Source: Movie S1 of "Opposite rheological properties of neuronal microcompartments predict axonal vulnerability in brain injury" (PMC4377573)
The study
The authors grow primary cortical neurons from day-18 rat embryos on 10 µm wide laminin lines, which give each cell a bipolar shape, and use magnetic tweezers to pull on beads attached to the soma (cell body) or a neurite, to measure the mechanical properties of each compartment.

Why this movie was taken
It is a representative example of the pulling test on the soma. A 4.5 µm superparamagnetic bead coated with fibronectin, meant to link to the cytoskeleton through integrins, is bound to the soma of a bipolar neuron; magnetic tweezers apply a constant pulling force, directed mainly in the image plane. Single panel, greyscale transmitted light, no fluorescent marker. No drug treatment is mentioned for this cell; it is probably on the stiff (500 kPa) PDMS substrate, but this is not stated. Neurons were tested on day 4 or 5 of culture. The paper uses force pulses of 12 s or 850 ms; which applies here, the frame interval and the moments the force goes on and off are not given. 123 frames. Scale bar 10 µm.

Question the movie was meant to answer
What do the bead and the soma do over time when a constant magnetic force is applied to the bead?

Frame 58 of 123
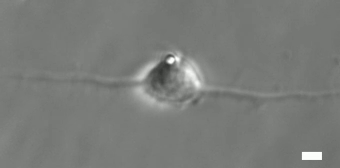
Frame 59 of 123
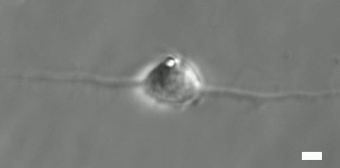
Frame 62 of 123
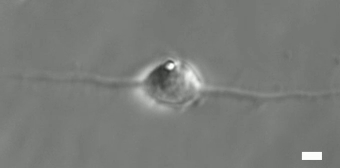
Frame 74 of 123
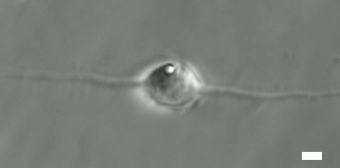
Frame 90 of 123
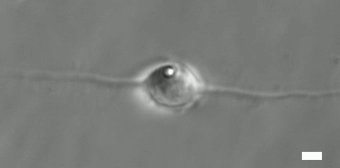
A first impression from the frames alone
The soma recovers faster and more completely than its creep predicts. Seen: the bead creeps a little over 6 µm over about 56 frames with no plateau, then returns about 60% by frame 62, 85% by frame 74 and essentially all by frame 90. Established: a passive linear material whose creep is spread over long times recovers at least as slowly as it crept, and keeps residual strain after an equal wait. Inference: the two halves of the test do not follow one linear law. Strain-stiffening cortex, a restoring pull from the anchored neurites, actomyosin contraction triggered by stretch, or loading that began before frame 1 or grew as the bead neared the magnet could each explain it. An active restoring response would be the most interesting of these.

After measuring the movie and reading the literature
Fast recovery probably reflects a late-starting movie clip
In this one neuron the pulled bead returns to, and slightly past, where the movie begins, but the clip shows no resting frame, and if it starts just after the magnet came on, one ordinary passive law can describe both stretch and recovery; an active recoil is not needed, though this movie alone cannot rule it out.

A magnetic bead on a neuron's cell body is pulled, creeps, and is released. The reader saw it return faster and more completely than its creep allows, and named active restoring as the most interesting cause.

First, the limits. This is one bead in one pulled soma (1 of 1). The force record and pre-load frames are unavailable, so the deciding test cannot be run.

The motion is real. The bead moves 6.25 µm by frame 57 and recovers 58% by frame 62, 84% by 74 and 104% by 90, relative to frame 1. Correcting for drift increases this to 112% at frame 90.

Frame 1 is a doubtful rest position. The bead moves fast from the first interval and no still frame precedes it. The far soma edge also ends beyond its frame-1 place, and the lower soma in frame 1 looks most like frame 64, mid-recovery, although focus changes weaken this.

A general passive linear model with frame 1 as rest fails (0.75 to 1.28 px). With onset about one frame earlier and rest about 1.7 µm further back, it fits both phases to 0.30 px. In neurite movie S2, which does include rest, recovery is 54%; deleting the first one to five loaded frames raises apparent recovery to 61 to 77%. A late start therefore can create the effect.

It does not follow that it did. When I simulated truly faster recoil starting at frame 1, the late-start model absorbed it too, with a false offset of 2.8 to 4.25 px. Other results also pull against my reading: the fit wants 1 missing frame, the symmetry test 2.5 to 4, and the loaded-frame count about 7; drift-corrected power-law fits keep a negative plastic term at every onset tried when rest is free; and the bead reverses slightly after frame 106.

The paper tips the balance. Its full trace with baseline, Figure 1C, keeps about 23% of the displacement 13 s after release, close to a passive power law with the soma's exponent. Figures 3 and 4 analyse creep only; soma stiffening with stress is reported, and actin and myosin drugs leave the exponent unchanged, but recovery under drugs is not shown.

Seen: complete return relative to frame 1. Inferred: late clip start, about 75%. Untested: any mechanism. The claim that no single linear law fits depends on frame 1 being rest, which is not supported. Quick recovery of this kind is already reported in other adherent cells (PMC11935143), so even the surviving alternative would be a new case of a known kind.

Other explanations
1. Active contraction triggered by stretch (about 7%): trace does not exclude it; onset at frame 1 needs plastic ratio -0.3 to -0.7 at 0.44 to 0.51 px rms. Latrunculin and blebbistatin leave the soma creep exponent unchanged (Figure 4A), but recovery was not measured, so this is weak evidence. 2. Passive nonlinearity: strain-stiffening or neurite restoring pull (about 10%): the soma stiffens with stress (Figure 3E; Figure S2) and so some departure from linearity is plausible, and may explain the negative plastic term. 3. Rising force near the magnet: Methods keep tip distance 60 to 120 µm for near-constant force; not tested in this movie, small over 6 µm (inference; included in rival 2). 4. Drift, focus change or soma rolling as the main cause (about 8%): drift is real but correction enlarges the overshoot; focus changes and the late reversal could come from rolling, untested.

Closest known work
PMC11935143 (opened at passages), nearest for the claimed effect: beads on adherent cells, power law plus plastic term for creep and relaxation; many cells show negative plastic compliance, i.e. quicker, steeper recovery, left open by its authors. Same: recovery faster than creep predicts. Differs: acoustic force, not neurons, loading onset known. PMC4377573 (source, opened): same experiment, incomplete recovery in Figure 1C, recovery not analysed. PMC7417586 (opened at passages): magnetic tweezers, superposed power laws, only partial recovery in cancer cells and fibroblasts. PMC4917937 (abstract only): optical tweezers rheology of neurons. Left as new: nothing established; at most an untested possible case in a neuron soma.

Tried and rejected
Creep-only fit predicting recovery: with onset at frame 1 it underpredicts recovery by about 2.5 to 5 px, reproducing the reader's puzzle; with onset free it is unconstrained (rest at its bound), so unusable. Pure power law with beta fixed at 0.34: worse, 0.6 to 1.4 px. Model-free symmetry of creep and recovery: prefers onset 2.5 to 4 frames early but leaves 0.5 to 1 px, so it disagrees with the 1 frame of the joint fit. Joint fit as proof of late onset: rejected by its own specificity test. The S2 fit gives a rest offset of -0.26 px where 0 is true and 0.74 where 1.15 is true, so errors of 0.1 to 0.4 px are expected. Debris patch as drift marker: unreliable. S4 tracking: too coarse. Restricting S1 to frame 90 or 106 leaves onset 1 frame and offset 3.4 px unchanged (0.22, 0.23 px rms).

